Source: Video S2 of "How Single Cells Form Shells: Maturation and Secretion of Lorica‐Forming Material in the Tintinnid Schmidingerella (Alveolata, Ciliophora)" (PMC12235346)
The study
The authors use light microscopy of living cells and electron microscopy of fixed cells to study how a marine planktonic ciliate makes, stores and releases the material for its transparent shell (lorica). At division the posterior daughter (opisthe) keeps the parental lorica; the anterior daughter (proter) builds a new one.

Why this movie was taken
It is part of the live description of dividing cells. It shows a very late divider of monoclonal strain SPMC 176 in ventrolateral view, by interference contrast on a compound microscope. No stain or fluorescent marker is described; contrast is optical. Lorica-forming material is visible in live cells as refractile granules. Single panel; frame interval, playback speed and scale are not given. The footage fades in, and the last frame is a credit card, not data.

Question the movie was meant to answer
How are the two future daughters, their cilia and the lorica-forming granules arranged in a living cell near the end of division, and what moves?

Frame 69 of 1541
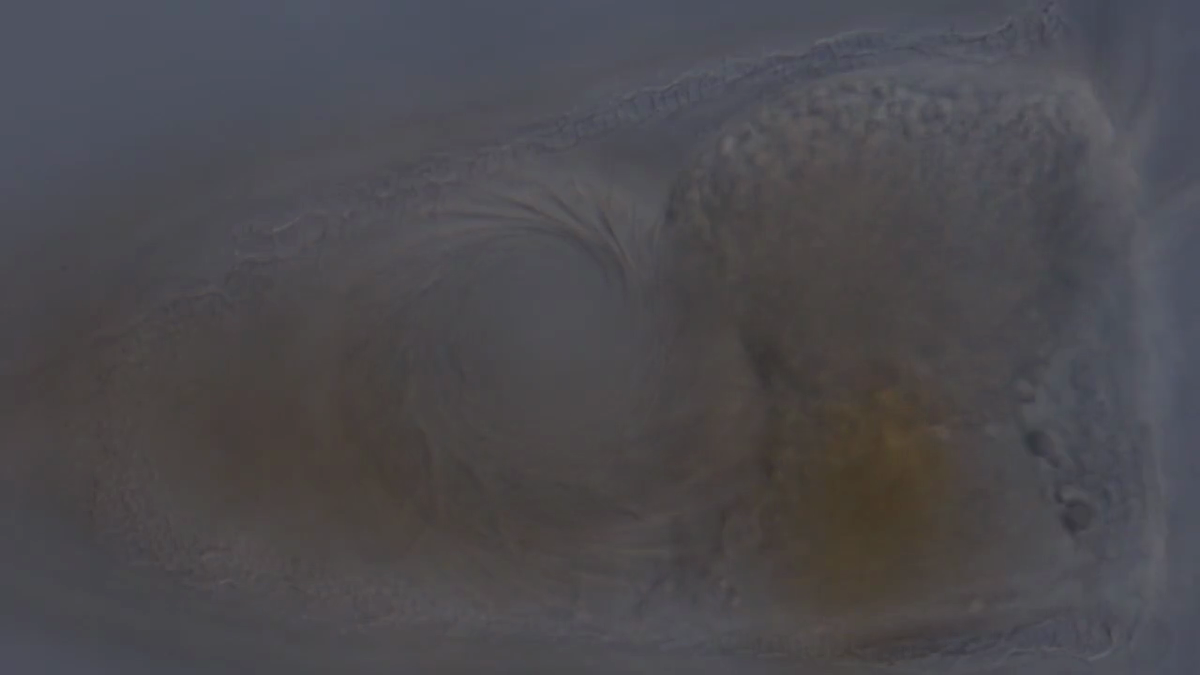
A tintinnid ciliate is completing division inside its lorica, the shell whose wall shows here in optical section as two layers joined by fine cross-struts, tapering toward the posterior end. In tintinnids a ring of adoral membranelles, compound plates of cilia, encircles the anterior peristomial field and drives both swimming and feeding. During division, a second set forms for the posterior daughter in a pouch below the cell surface, which later opens out (PMC11853588). The opisthe keeps the parental lorica, whereas the proter must leave and build its own, so it needs a ready store of wall material, made beforehand as granules.

The two daughters are already distinct. The proter fills the wide part near the lorica opening, and bright, refractile grains crowd its periphery, probably lorica-forming granules, though optics alone cannot separate them from other inclusions. The opisthe lies behind it, its new membranelles sweeping in a curved fan around a smooth, clear area, probably the water space over its peristomial field. Pigmented masses in both daughters are probably ingested algae. A cleft separates much of the two bodies. In stained cells at this stage only a dorsal cytoplasmic bond still joins them (PMC11853588), but no bridge is resolved in this dim, fade-in frame. One frame cannot show beating; the movie will test which cilia, granules or cell bodies move before separation.

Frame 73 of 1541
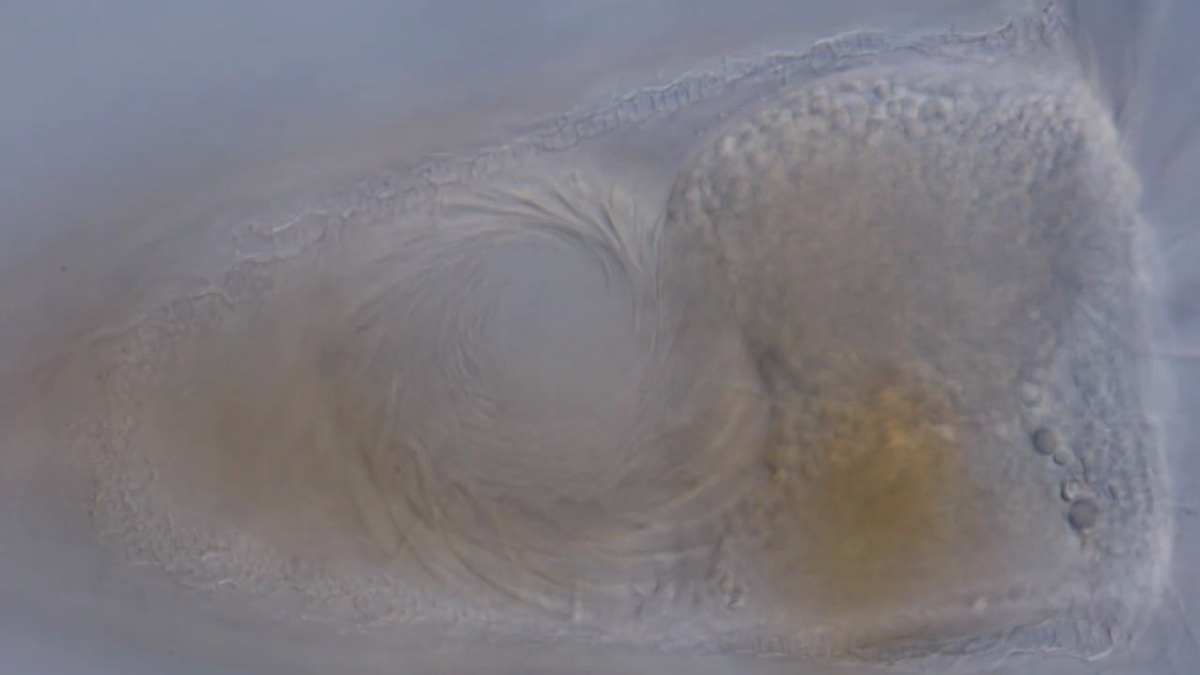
The opisthe already carries an almost complete oral ciliature. Its membranelles form a pinwheel around the smooth, clear space over the peristomial field, so the fan noted earlier is only one arc of a near-complete whorl. We look obliquely into this ring, which means the opisthe's oral end faces sideways rather than toward the lorica opening, where the proter still sits. This fits the enantiotropic division typical of tintinnids, in which the daughters' main axes shift apart, and the oblique setting of the opisthe's oral ring in very late dividers (PMC11853588); the opisthe would have to reorient once the proter leaves. The membranelles are arranged somewhat differently than before, probably by beating, but the fade-in could also account for this.

The proter stores rounded, refractile granules packed tightly beneath its surface, especially along its side and anterior shoulder. These are probably lorica-forming granules, placed where they could be secreted. They show no clear displacement or release, and both cell bodies stay in place. Fine processes beyond the opening are probably the proter's own membranelles.

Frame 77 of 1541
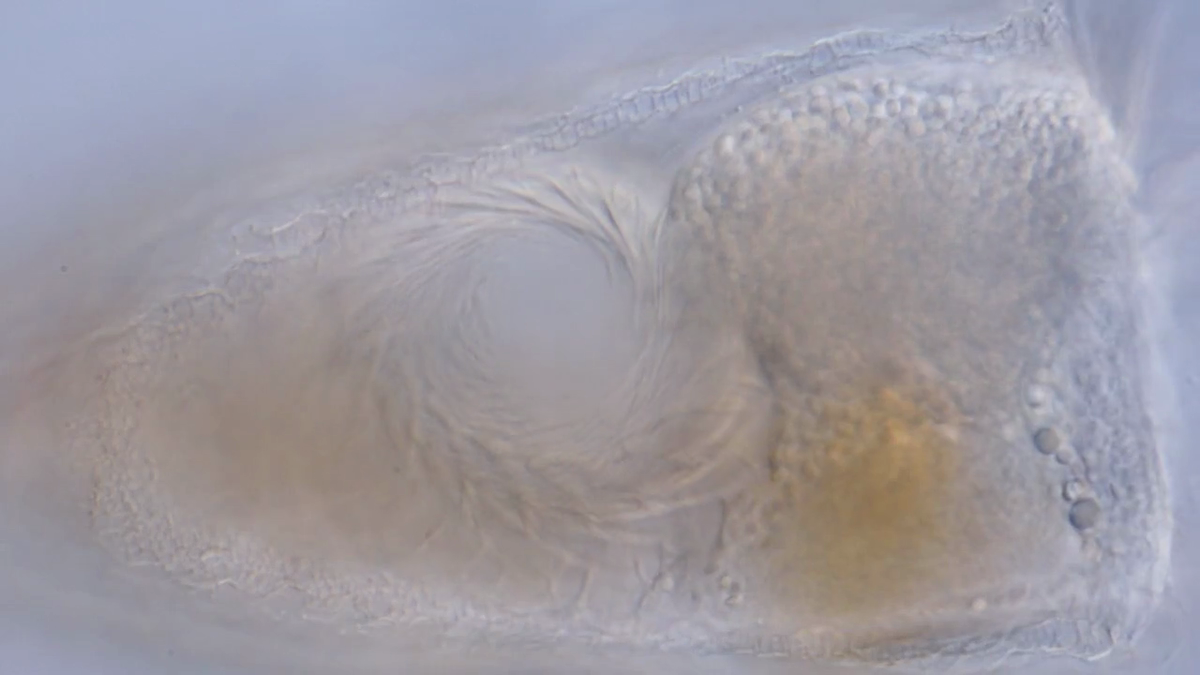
The opisthe's new membranelles are already motile while the proter still occupies the front of the lorica. In the arc away from the cleft's open end, the long plates that swept outward in smooth parallel curves now bunch into overlapping tufts, with their outer ends in new positions. The arc beside the proter's rounded shoulder barely changes, which argues against rotation of the whole cell. Brightening alone could not rearrange the plates this way, so beating is now the better reading of the earlier difference.

Each membranelle is a plate of closely set cilia that bend together, driven by axonemal dynein. Unequal movement around the ring would fit neighbouring plates beating out of phase, as in a metachronal wave, but these few frames do not show a travelling wave. The plates may also be partly hindered in this tight space.

The proter's peripheral granules and the larger globules near its anterior end keep their positions, so there is no sign of granule transport or secretion over this short interval.

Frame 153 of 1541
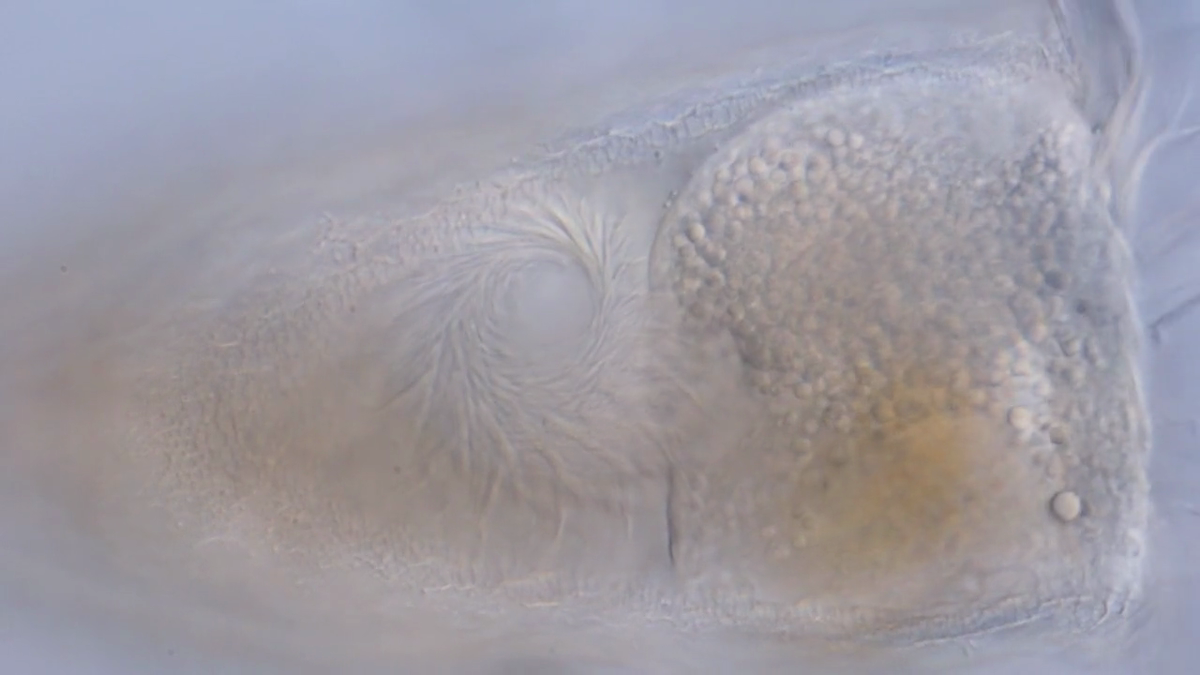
The proter rocks back and forth along the lorica while the shell stays fixed. Its granules and globules shift together by up to about half a granule's width within a few frames and then partly return, so the whole cell body is moving rather than its contents. Pull from its beating membranelles, or contraction of the cell, could cause this; the frames do not separate them.

The proter holds its granule store as a broad layer beneath much of its surface, not just along the side and anterior shoulder. Tightly packed, rounded granules now cover much of its face, probably because the focal plane has moved to the cell cortex. The large globules flip from dark to bright and the lorica wall loses sharpness at the same time, so this is not new synthesis. If these are lorica-forming granules, such a wide cortical reserve would let the proter release wall material over a large area once it is free. No discharge is visible.

The opisthe's membranelles form a tight spiral around a narrower clear space, and this too is better explained by focus than by closure of the peristome. The proter's own membranelles change position beyond the lorica opening, so both daughters have motile oral cilia. A sharp line now marks part of their boundary, but does not show whether the cytoplasm is fully severed.

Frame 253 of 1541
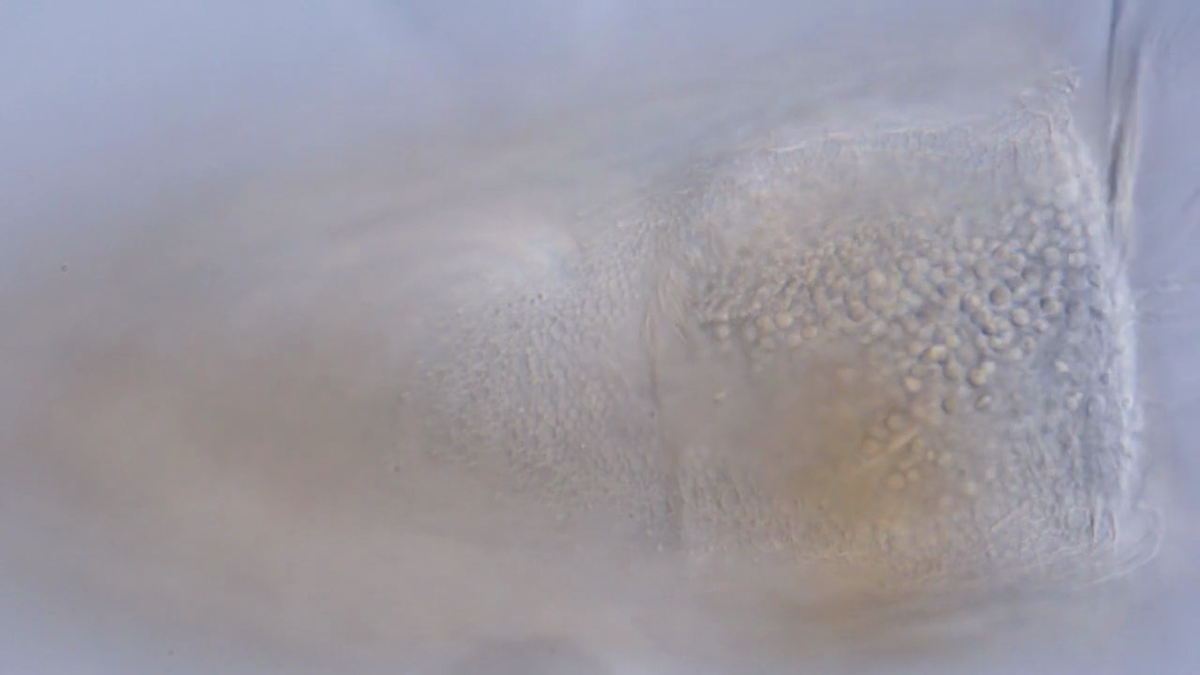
The proter's granule store is uneven in both place and size: close to its surface, the granules form a band across the side and anterior part of the cell, and thin out over the pigmented, probably food-filled region. Much finer granules fill the outer, posterior part of the band, bordered by coarse ones. This resembles the stripe of small lorica-forming granules embedded in larger ones that lies under the proter's lateral ciliary field in stained very late dividers (PMC11853588), and strengthens the identification. The granule field narrows gradually while the opisthe's membranelle whorl and the proter's large globules fade, so the focal plane is moving through the cells; the granules are not being consumed or discharged.

The proter keeps rocking back and forth by up to most of a coarse granule's width, and the granules ride along with it. Its membranelles keep changing posture beyond the opening, but it has not begun to leave.

No comparable coarse granules have appeared in the opisthe at the levels seen so far. The fine stippling now over it continues across the proter's flank and has the polygonal mesh of the chambered lorica wall. This asymmetry fits the daughters' fates, since only the proter must build a shell.

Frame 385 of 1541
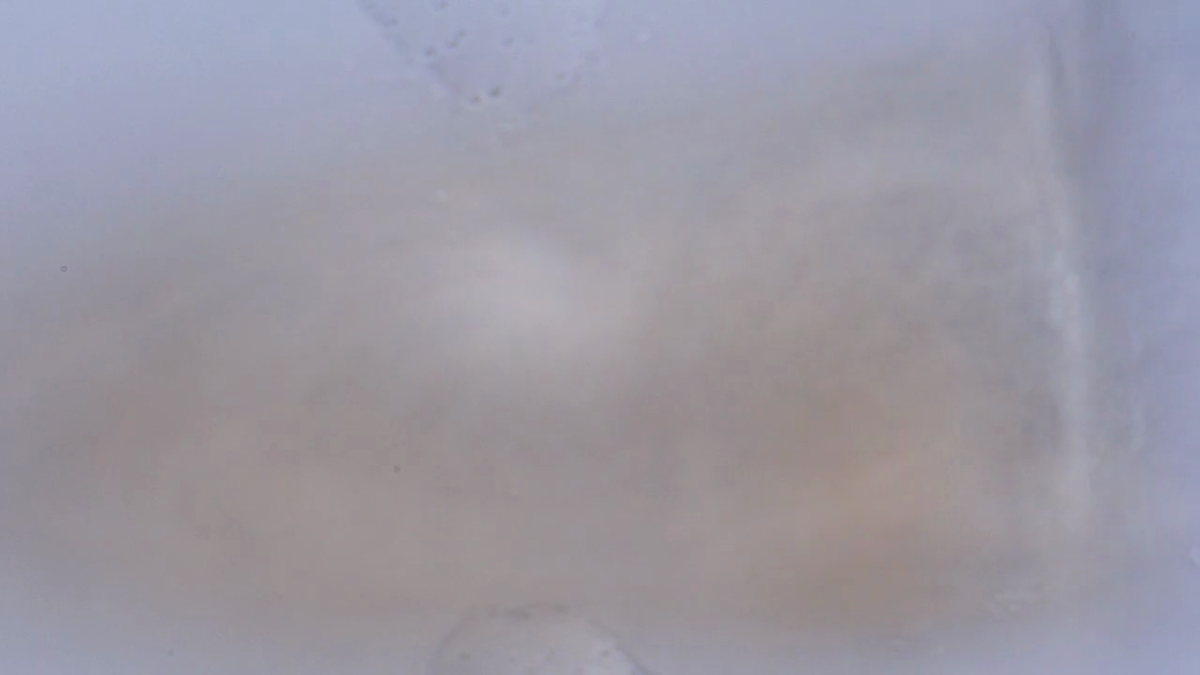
The proter's granules lie just inside the lorica wall, and the focal plane now passes outward through both layers. The coarse granules thin to scattered grains and vanish first. The fine mesh of the wall then sharpens, shrinks to a rough strip near the opening, and finally blurs along with both cell bodies. This order supports my earlier reading that the fine stippling is the chambered wall, and it places the granules at the cortex on this side of the cell. The wall near the opening stays sharp longest, as expected where the lorica is widest.

The proter's membranelles keep changing shape beyond the rim while they can be resolved, so its oral cilia remain active, probably drawing on axonemal dynein throughout. The granules' disappearance is not discharge: no material accumulates outside the cell, and the wall and opisthe fade too. By the end, neither separation nor secretion can be judged, but the proter's pigmented mass remains in place, so it has not left.

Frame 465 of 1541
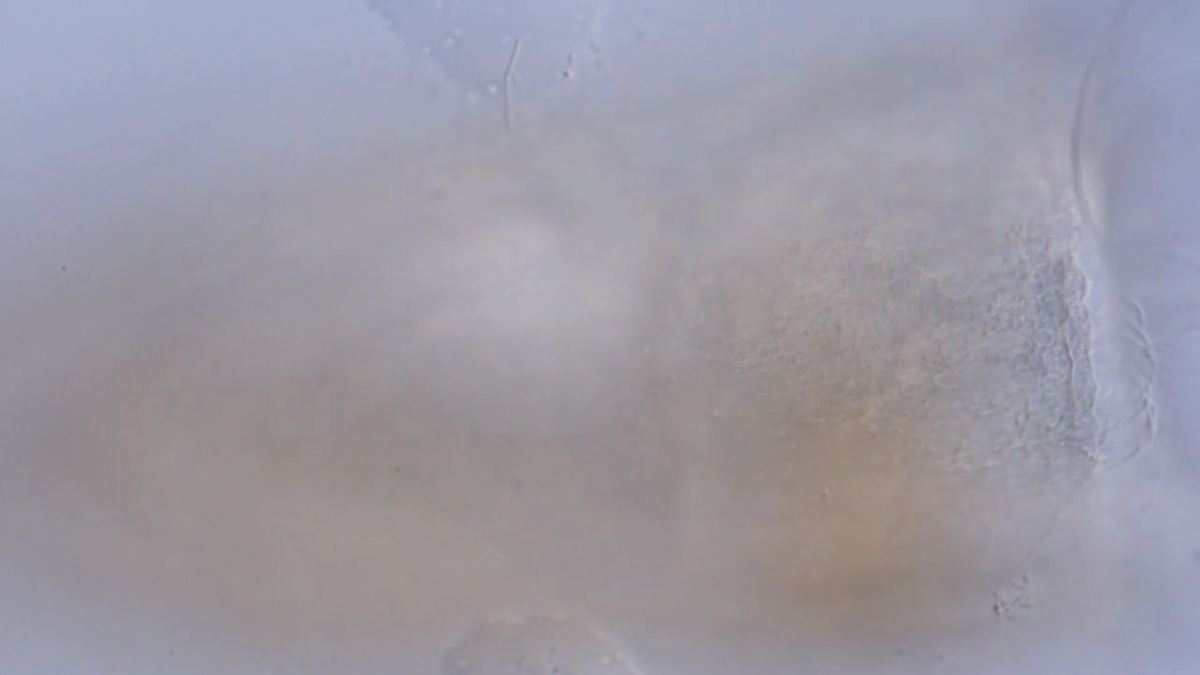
The proter is still in the lorica opening with its oral cilia beating, while the focal plane comes back in through the shell. Its membranelles bow out past the rim as long, curved filaments, which go from a wide, loose sweep to tighter loops and end as a wavy fringe close to the rim. At first some filaments seem to cross the outer face of the wall, so the cilia probably curl back over the rim during part of the beat. A wave direction cannot be read from these frames.

The lorica wall returns in reverse order: isolated flecks near the opening, then a linked mesh of small polygons edged by a scalloped double line, probably the rim, and finally fine texture farther back over the proter. The strip that vanished last reappears first in the same place, so it is fixed wall rather than newly secreted material. The proter's coarse granules, deeper than this, are not yet resolved, and its pigmented mass stays put.

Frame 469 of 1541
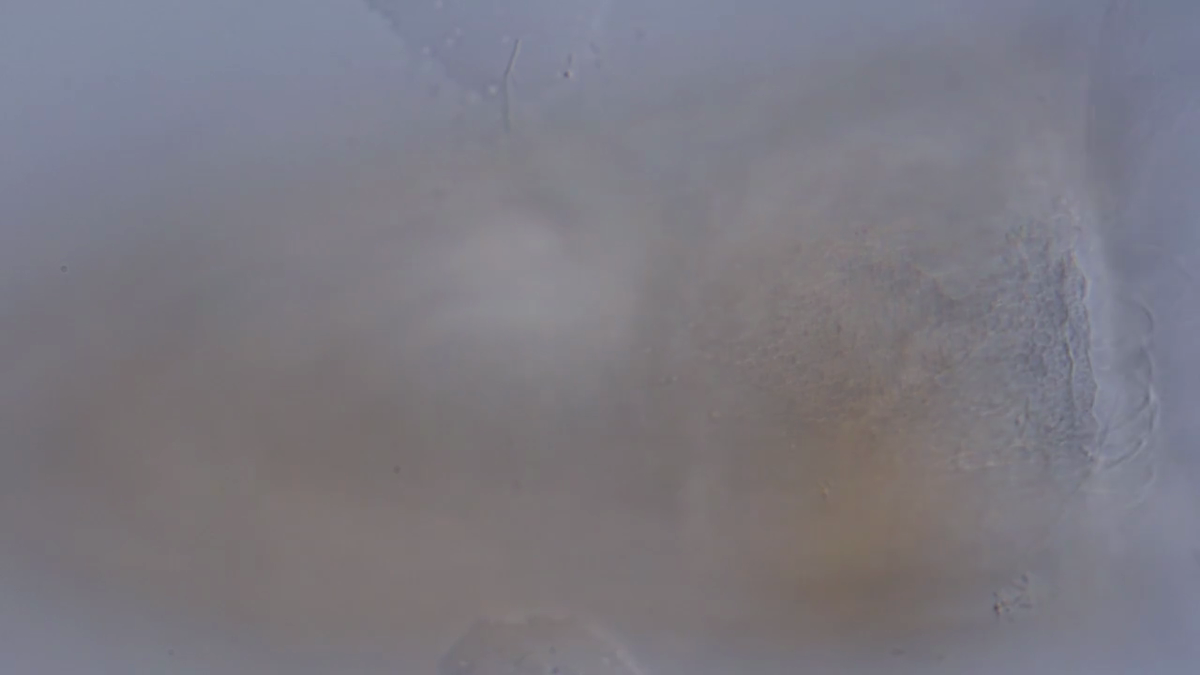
The proter's oral cilia keep beating, and this interval separates their movement from focus better than earlier ones. The wall mesh and the scalloped rim hold their shape and sharpness, yet beyond the rim one long, curved filament toward one side of the opening is no longer resolved. The loops near the middle also change shape, and those toward the other side become more distinct, slanting strands. Since the fixed wall serves as a focus reference, the membranelles themselves have probably swung to new positions, some leaving the focal plane as they bend. A few frames are too little to give beat direction or show a metachronal wave.

The proter has not advanced: its pigmented mass and the rim keep their relative positions. Beating without displacement suggests that it is still held, perhaps by a remaining link to the opisthe or simply by the confined space, but neither can be seen here. The whole field dims evenly, probably through a change in lighting or a video fade, so the darker cell bodies do not indicate pigment or granule changes.

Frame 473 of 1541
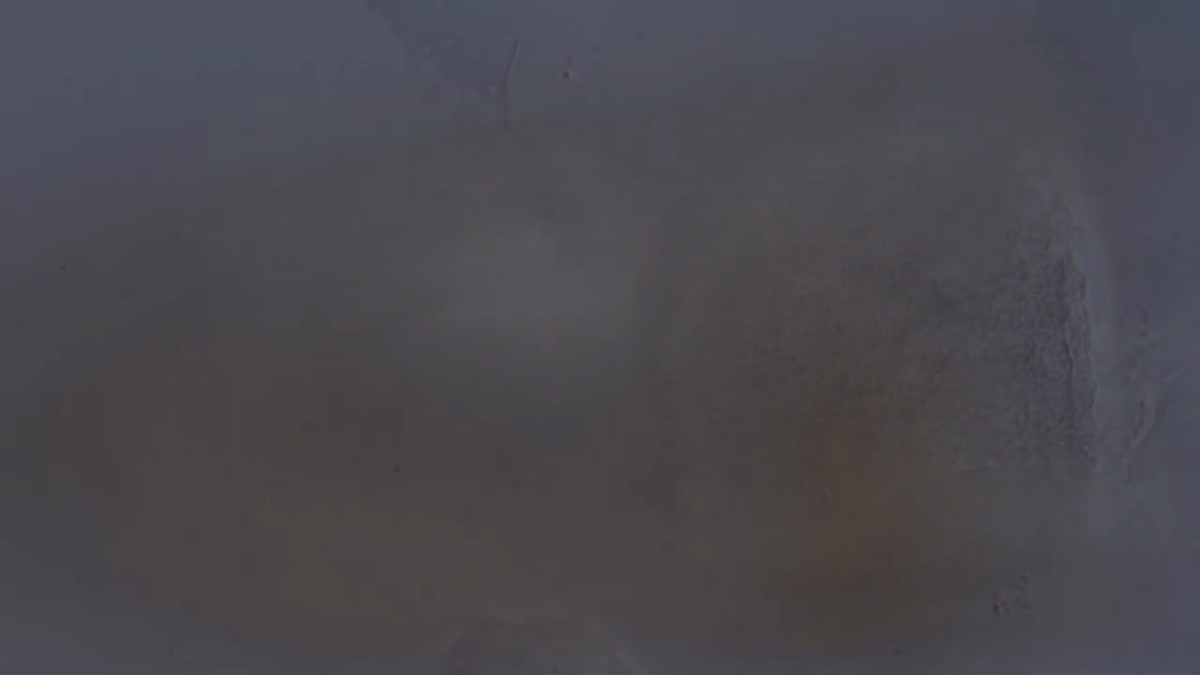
The proter's oral cilia are probably still beating while the cell itself stays in the lorica opening. Beyond the rim, the smooth, closed loops of the membranelles have given way to shorter, slanting strands, one apparently reaching farther outward, while the scalloped rim keeps its place and outline. A change of posture against a fixed wall fits continued ciliary bending, but the falling light also erases fine filaments, so this is weaker evidence than the previous interval gave.

The proter's pigmented mass has not shifted relative to the rim, so there is still no sign of it leaving. The darkening covers the cells, wall and surrounding water alike, which now favours a video fade-out over any change in the cells. Neither granule release nor the state of a link between the daughters can be judged here, and if a new shot follows, its cell positions should not be read as movement from this one.

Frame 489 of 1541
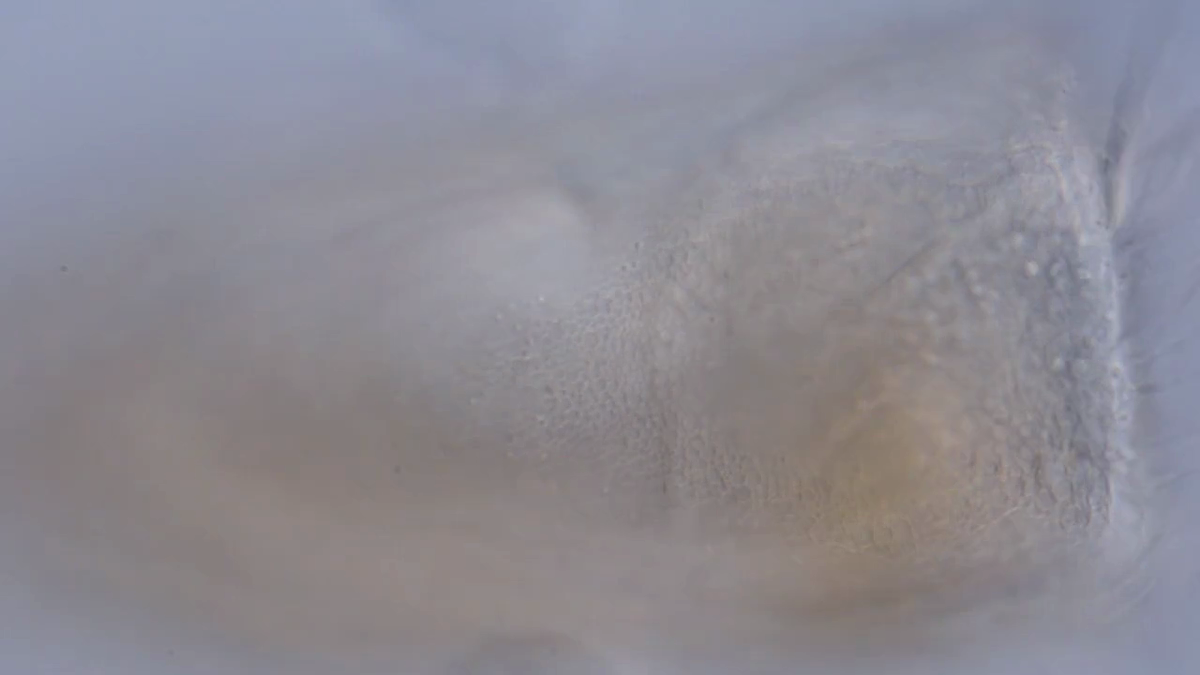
The proter is still in the lorica opening when the view returns after a fade to black, and it still carries its granule store. The time lost in the cut is unknown, but the pigmented mass and the opisthe's clear area lie almost where they were, so this is probably the same cell. Rounded, refractile granules, probably lorica-forming, are scattered behind the rim and become sparser toward the proter's pigmented region; at this shallow level probably only the outermost ones are in focus. Their return at a deeper focal level supports my reading that they had only gone out of focus, not been discharged.

A finer stippling runs from the proter's flank over the front of the opisthe, across a faint transverse line. Its polygonal mesh and its continuity over both daughters favour chambered wall.

At one side of the opening, the proter's membranelles change from a curved sweep along the rim to a straighter, tapered bundle, so its oral cilia still beat. Its granules meanwhile seem to shift together toward the opening against the fixed mesh, so the cell body probably moves slightly too. The link between the daughters remains unresolved.

